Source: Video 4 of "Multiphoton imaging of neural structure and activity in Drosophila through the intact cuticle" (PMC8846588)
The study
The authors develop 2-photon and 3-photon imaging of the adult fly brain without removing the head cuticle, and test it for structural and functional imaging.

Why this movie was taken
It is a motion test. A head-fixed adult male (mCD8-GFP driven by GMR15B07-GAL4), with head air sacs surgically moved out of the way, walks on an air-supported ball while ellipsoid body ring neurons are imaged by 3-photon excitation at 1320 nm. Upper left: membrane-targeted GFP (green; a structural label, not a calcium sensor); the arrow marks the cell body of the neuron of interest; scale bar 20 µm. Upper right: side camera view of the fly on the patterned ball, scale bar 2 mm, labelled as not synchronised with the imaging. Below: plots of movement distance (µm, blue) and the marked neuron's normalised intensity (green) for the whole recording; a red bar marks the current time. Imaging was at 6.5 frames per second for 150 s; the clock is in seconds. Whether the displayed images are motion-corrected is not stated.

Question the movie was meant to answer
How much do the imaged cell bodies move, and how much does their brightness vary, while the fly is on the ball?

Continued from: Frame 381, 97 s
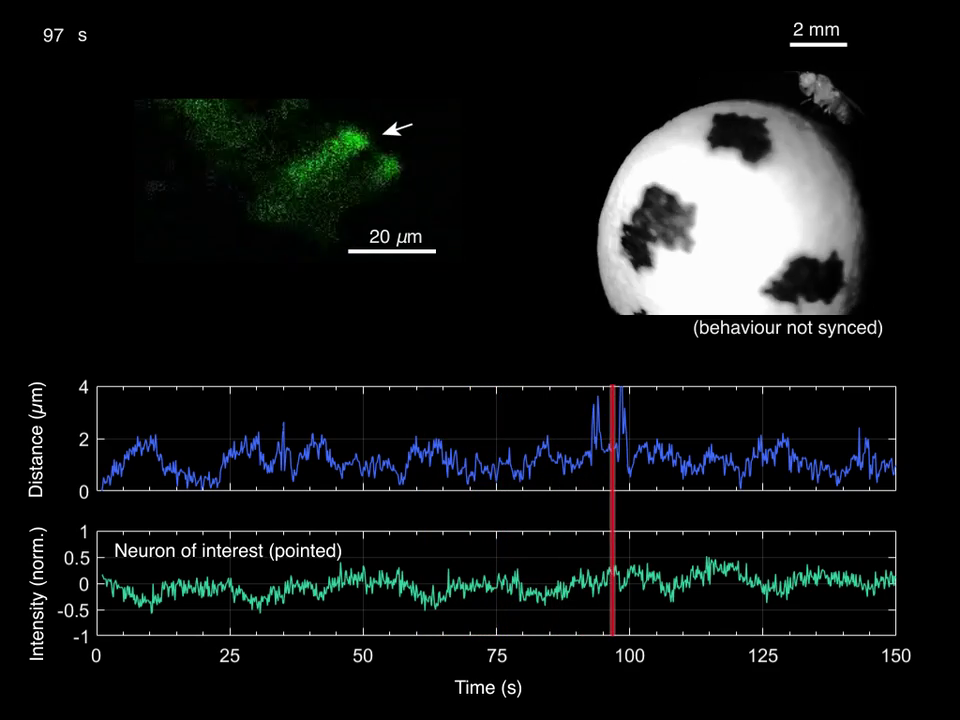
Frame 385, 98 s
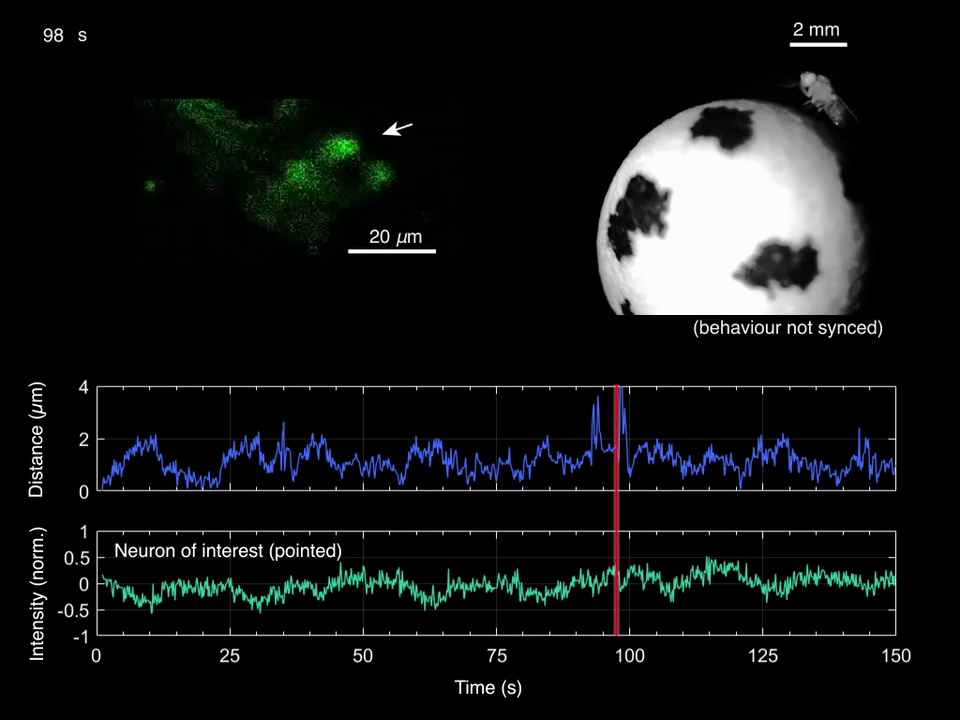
The brain is pulled inward again, and the tissue plane lost at 97 s comes back within about a second. The marked and outer somata jump together by about 3 µm between successive images toward the inward neurite-like streak, the direction of the earlier pulls. The third soma regains its compact outline and the isolated profile reappears, so the broad band at 97 s was a transient tilt, depth change or scan smear, not a lasting rearrangement. The quick recovery again suggests elastic tissue.

The marked soma stays compact, with brightness close to its 97 s level. It now lies about 3.5 µm from its reference position, the farthest of the recording so far, which fits the trace's peak reaching about 4 µm since the plot runs about 1 s behind the images. Only one new image falls here, so it cannot show how long the pull is held.

The ball's camera-facing surface turns about 14 degrees toward the fly's head, largely undoing the previous turn. That resembles a rocking turn, but without synchrony it cannot be assigned as the cause of the pull.

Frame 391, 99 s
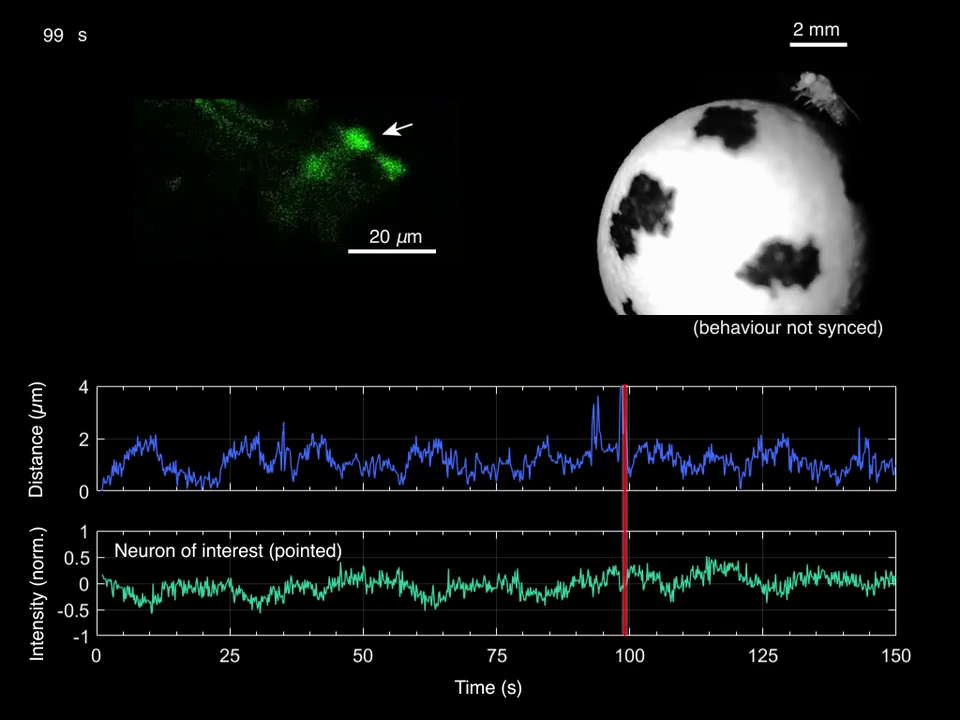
The brain springs back from its latest inward pull, returning outward in about a second and a half. All three somata shift together by roughly 3.5-4 µm over two successive images. Because they keep nearly the same spacing, this is tissue recoil rather than cells rearranging. The distance trace drops steeply from its peak at or above 4 µm to below 1 µm, with a brief shoulder near 3 µm, so the recoil was probably uneven. Release of a brief contraction followed by passive elastic recoil would explain this, but the contraction is still a guess.

The focal plane also changes. mCD8-GFP brightens in the marked and outer somata, and the outer soma now extends toward the marked one, probably as more of its membrane or a neurite enters focus. The isolated profile and diffuse tissue fade, as they did when the third excursion relaxed. The pull therefore had a depth or tilt component as well as a lateral one.

The fly's posture changes slightly and the ball barely turns, but the unsynchronised view cannot link either to the recoil.

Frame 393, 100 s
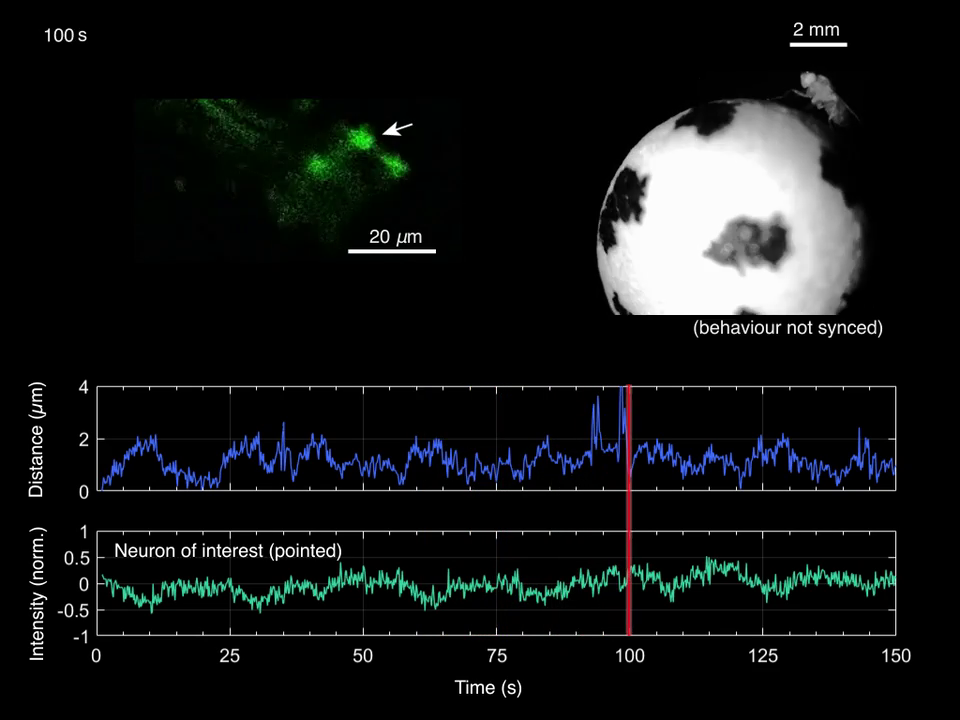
The brain's recoil carries on outward rather than stopping at the reference position. All three somata move outward together by about 1 µm, keeping their spacing, and the cluster goes from about 0.6 µm to about 1 µm from reference. The low of roughly 0.5-1 µm in the distance trace near 100 s, allowing for the plot's delay, belongs to the moment before this shift. A slight overshoot is what a soft, elastically held tissue would do, although the slow drift may simply be resuming in the same direction.

mCD8-GFP stays within a few percent of its previous level in the marked and outer somata, which remain bridged by labelled membrane, and the isolated profile stays faint. The focal depth therefore hardly changes with this last movement.

The fly turns the ball about 15-20 degrees, its camera-facing surface moving toward the head about an axis near the feet, and reaches a foreleg forward. This again fits a turn toward the camera, but the unsynchronised view cannot link it to this movement.

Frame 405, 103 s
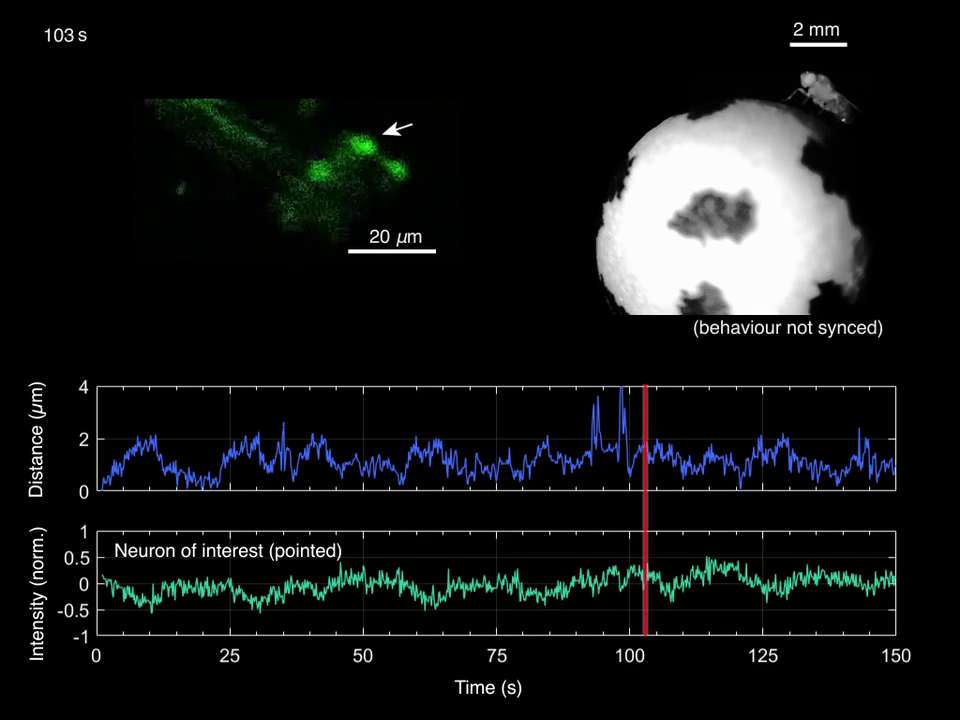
The brain continues outward from its recoiled position into another slow excursion, in the direction of the earlier drifts rather than the abrupt pulls. All three ring-neuron somata end about 1.4 µm from their 100 s positions with nearly unchanged spacing, and the trace climbs from about 1 µm to nearly 2 µm. Movement along the usual outward direction comes mainly in the first second, while the isolated profile and diffuse tissue become clearer only briefly near 101 s and weaken again by 102.5 s, when the cluster shifts sideways. Lateral movement therefore precedes any lasting change of depth or tilt, as in the fifth excursion. The marked soma stays bright, so it probably still lies within the focal volume. The violent pulls therefore left no obvious lasting displacement of the tissue.

The fly turns the ball by about 20 degrees, mostly before 102 s, and its camera-facing surface again moves toward the head, fitting a continued turn toward the camera. The ball then nearly stops. This order cannot be compared with the brain's drift because the views are unsynchronised.

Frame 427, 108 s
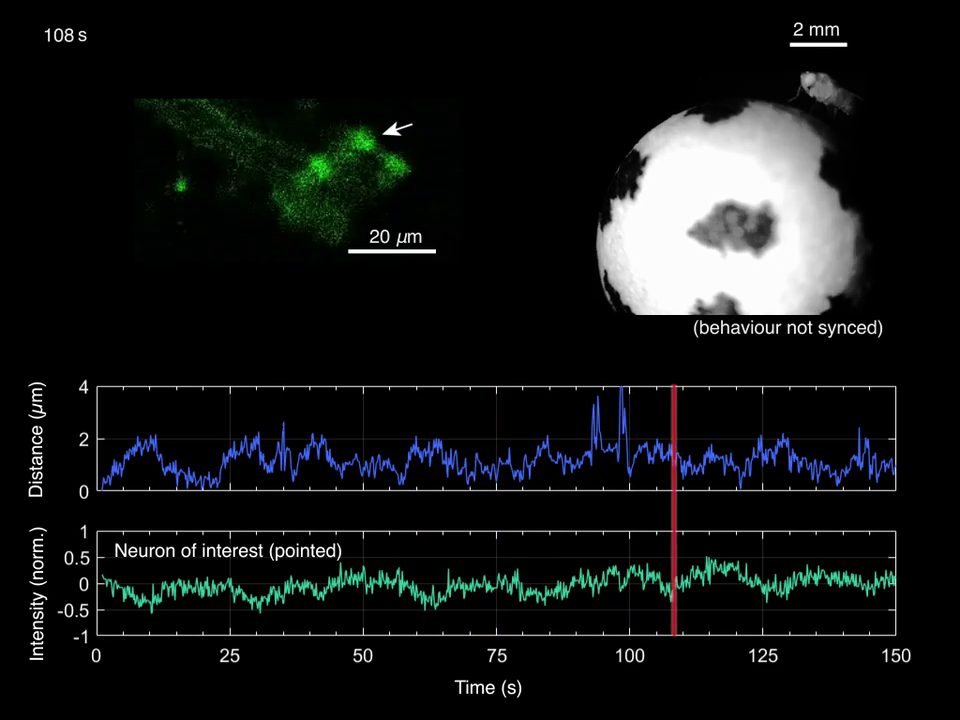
The brain lingers near the outer end of its sixth slow excursion, where depth or tilt seems to change more than lateral position. The three ring-neuron somata shift together by only about 1 µm, and displacement stays roughly between 1 and 2 µm. Yet the marked soma's mCD8-GFP falls by about a quarter near 106 s, when it looks more diffuse and its outer neighbour also weakens; both have largely recovered by 108 s. The third soma brightens from about 104 s, the isolated profile becomes distinct by about 105 s, and the diffuse tissue beneath the somata strengthens with them; all three are still raised at 108 s. These opposite changes repeat the earlier swings, so the abrupt pulls did not abolish the tissue's usual path. The dimming lags the lateral rise by several seconds, so lateral displacement alone poorly predicts brightness.

The fly turns the ball only about 10 degrees, its camera-facing surface moving toward the tail. A small turn away or postural push would fit, but the unsynchronised view cannot link it to the brain's movement.

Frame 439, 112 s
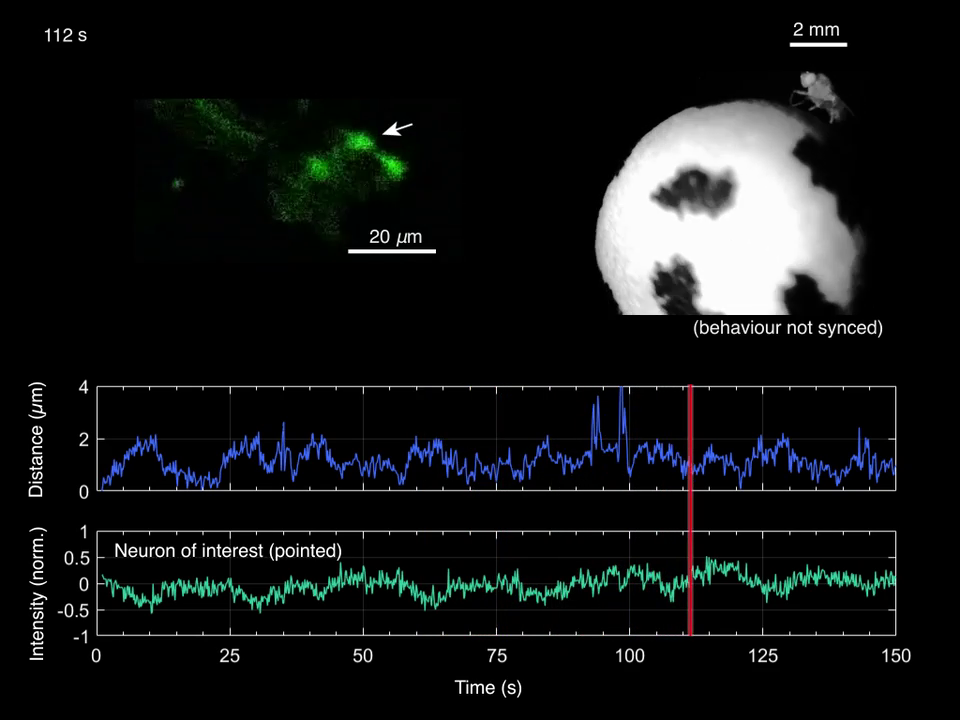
The brain relaxes from its sixth excursion, and the focal plane moves back through the middle of the outer ring-neuron soma. That cell brightens by about a quarter by 110 s and becomes more compact, while the marked soma, which had already recovered most of its signal, brightens only slightly; its mCD8-GFP trace climbs from about -0.3 to above zero, partly reflecting the earlier rise because the plot runs about 1 s late. Meanwhile the isolated profile, third soma and diffuse tissue beneath the somata fade, the reciprocal change seen in earlier returns. The whole cluster shifts only about 0.5-1 µm inward with its spacing kept, so a small movement in depth or tilt probably explains the recovery better than lateral movement. In a calcium recording, this rise could pass for activity. The inward streak also weakens, although it had cleared by the end of the fourth excursion, so the tissue probably does not return to exactly the same plane.

The fly turns the ball in two bursts of about 14 degrees each, separated by a pause of roughly two seconds. The camera-facing surface moves toward its head about an axis near its feet, fitting a turn toward the camera. Without synchrony, neither burst can be linked to the brain's relaxation.

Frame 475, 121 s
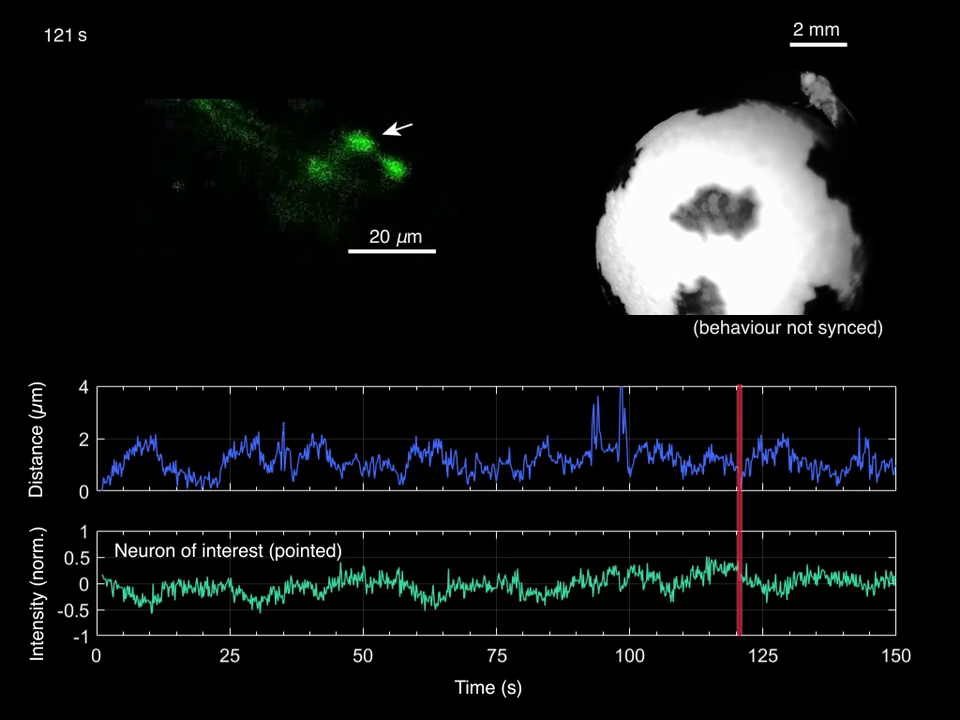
The brain settles into a plateau that gives the marked soma its strongest mCD8-GFP signal of the recording. Its trace climbs to about 0.4-0.5 normalised units by 115 s and stays near 0.3-0.4 until about 120 s, although displacement is around 1-1.5 µm. As displacement drops below 0.5 µm near 121 s, the signal falls towards 0.1, so the reference position probably never placed this soma in best focus. Such a late peak also argues against substantial cumulative bleaching.

The marked and outer somata stay compact with their spacing kept, while the third soma weakens by about 116 s and the isolated profile and diffuse tissue fade. This extends the sixth excursion's return beyond its starting depth or tilt, and fits a plane shift rather than a change in GFP.

The fly turns the ball roughly 12-15 degrees by 113 s, its camera-facing surface moving towards the tail, which fits a turn away from the camera. The ball then stays nearly still, but without synchrony this stillness cannot explain the plateau.

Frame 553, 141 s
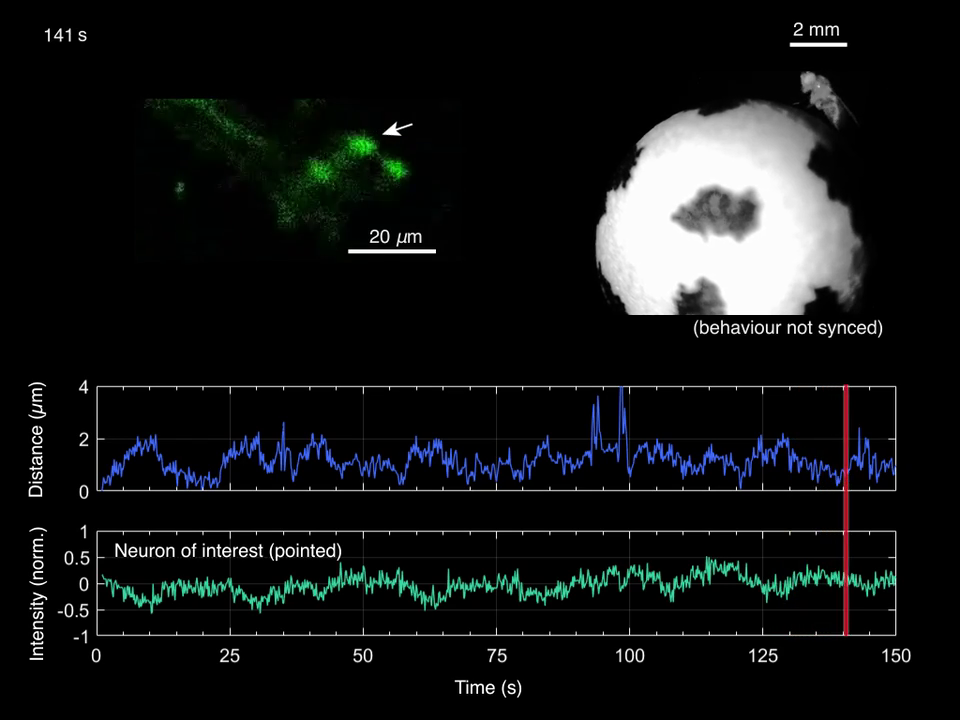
The brain makes a seventh slow excursion along what is probably its usual path, then begins to leave rest again. The marked soma's displacement rises from below 0.5 µm to about 1.5 µm by 124 s and 2 µm by 128-130 s, then falls to about 0.5 µm by 138 s. Its mCD8-GFP drops to about -0.1 to -0.2 normalised units and recovers to about 0.1 by 131-134 s, ahead of the full lateral return. Meanwhile the outer soma dims, while the third soma, isolated profile and diffuse tissue brighten, then reverse by 138 s, again fitting depth or tilt.

By 139-140 s the cluster has already shifted almost 1 µm, and the isolated profile and diffuse tissue reappear just after, at 140-141 s, so lateral movement again slightly precedes the change of plane. The slow swings have peaked about 20-22 s apart, apart from one gap of about 12 s before the third, suggesting a recurring slow drive. Haemolymph flow or gut contractions are candidates, but only guesses.

The fly leaves the ball essentially still across these samples, so stepping is not evident, though the unsynchronised view cannot exclude it as a cause.

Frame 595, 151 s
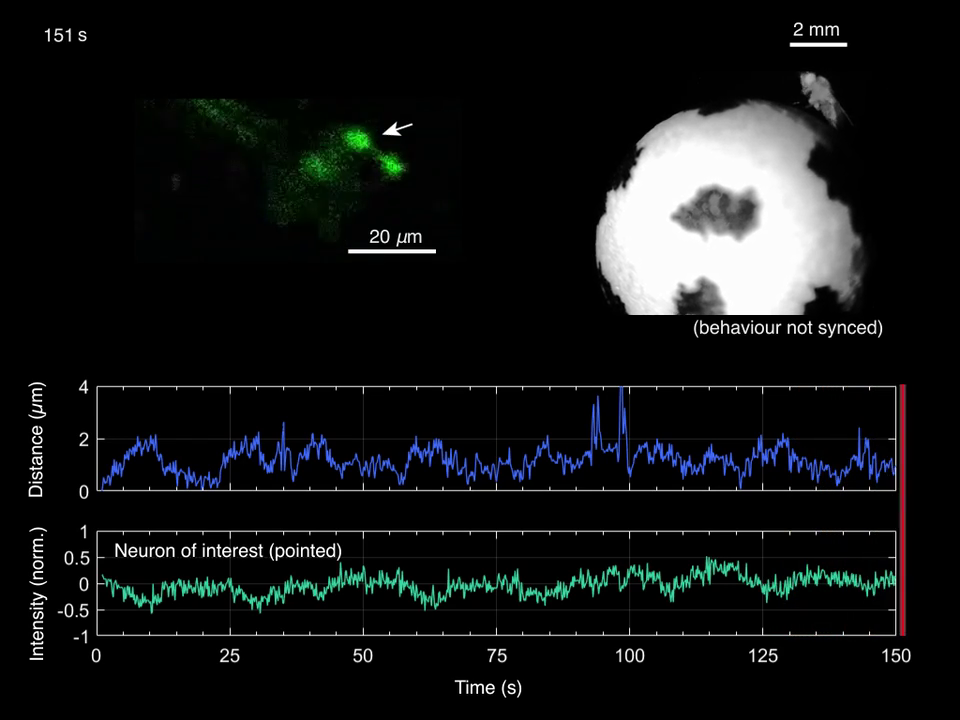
The brain makes an eighth excursion, shorter than most earlier swings, then relaxes as the recording ends. The marked soma's displacement climbs from below 1 µm to about 2 µm by 143-145 s, with a brief spike near 2.4 µm, and falls back to about 1 µm or less by 147-150 s. The third soma and isolated profile brighten by 142-144 s and fade by 151 s, when the marked and outer somata are compact and bright. This again fits a depth or tilt change; the marked soma dims only slightly, so it probably stays mostly in focus.

The somata end about 1.5 µm inward of their 141 s positions with spacing kept, yet displacement is similar. Distance has no direction, so equal values can describe different tissue positions.

The marked soma's mCD8-GFP ends near its starting level, so any cumulative bleaching is small beside the motion-related swings. The ball stays still, so this last excursion offers no evidence of stepping, though the views are unsynchronised.

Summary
Ring-neuron somata ride on soft brain tissue inside a fixed head, so forces within the fly can still move them. The three somata keep their spacing to within about 0.5 µm and move as one piece of tissue. The brain makes eight slow excursions, most reaching roughly 2 µm (near 8-11, 27-31, 40-43, 60-65, 83-85, 103-107, 128-130 and 143-145 s), each followed by at least partial return. In most swings the marked and outer somata dim while the third soma and isolated profile brighten, then reverse, which fits depth or tilt change. Three abrupt pulls in the opposite direction, near 33, 92-93 and 97-98 s, move the cluster about 2.7-3 µm inward between images and recoil within seconds; a different tissue plane enters view at 33 and 97 s. The neuron is brightest near 115-120 s and ends near its starting level. mCD8-GFP reports membrane, so these changes are not firing. The fly mainly turns in place, swinging the ball to and fro by up to 27 degrees between about 40 and 112 s, with little sign of forward walking; it is nearly still before and after.

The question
Partly. The marked soma usually stays within about 2 µm of its reference position, less than half its width, except during the abrupt pulls, where the plotted distance reaches about 2.6 µm near 35 s and 4 µm or more near 98 s. Its intensity varies mostly between about -0.5 and +0.5 normalised units, with dips lasting several seconds. The complete traces show this best, though they run about 1 s behind the images; images at 0, 44, 103 and 151 s show the soma remaining recognisable, and 33 and 97 s show brief plane changes. The movie cannot give depth displacement, tell how much motion walking causes (the behaviour is unsynchronised, intermittent and mostly turning), or say how other flies or cells compare. Photon noise also contributes to the rapid intensity variation.

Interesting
1. The slow swings recur about every 20 s, apart from one gap of 12 s and a shorter last one of about 17 s, suggesting an internal drive such as gut contraction or changing haemolymph flow; in adult flies generally, heartbeat peristalsis periodically reverses direction (PMC5362267). They continue after the ball stops moving. The recurrence is fairly clear, the cause a guess. Synchronised imaging of heart, abdomen and proboscis, then pausing the heartbeat, would test it.

2. The abrupt pulls oppose the slow drifts, suggesting a separate force, perhaps a head-muscle or oesophageal contraction. I am fairly confident of the direction, not the source. Tracking the proboscis and cutting candidate muscles would test it; unoperated controls would show whether moving the air sacs loosened the brain.

3. Neighbouring somata change brightness oppositely, and the change of plane follows the lateral drift by about 1-2 s, so the tissue probably shifts first and tilts or changes depth slightly later. Lateral motion correction would not remove this, and it could mimic activity in calcium recordings. I am moderately confident. Fast volumetric imaging with calcium-insensitive and calcium-sensitive labels together would separate movement from activity.

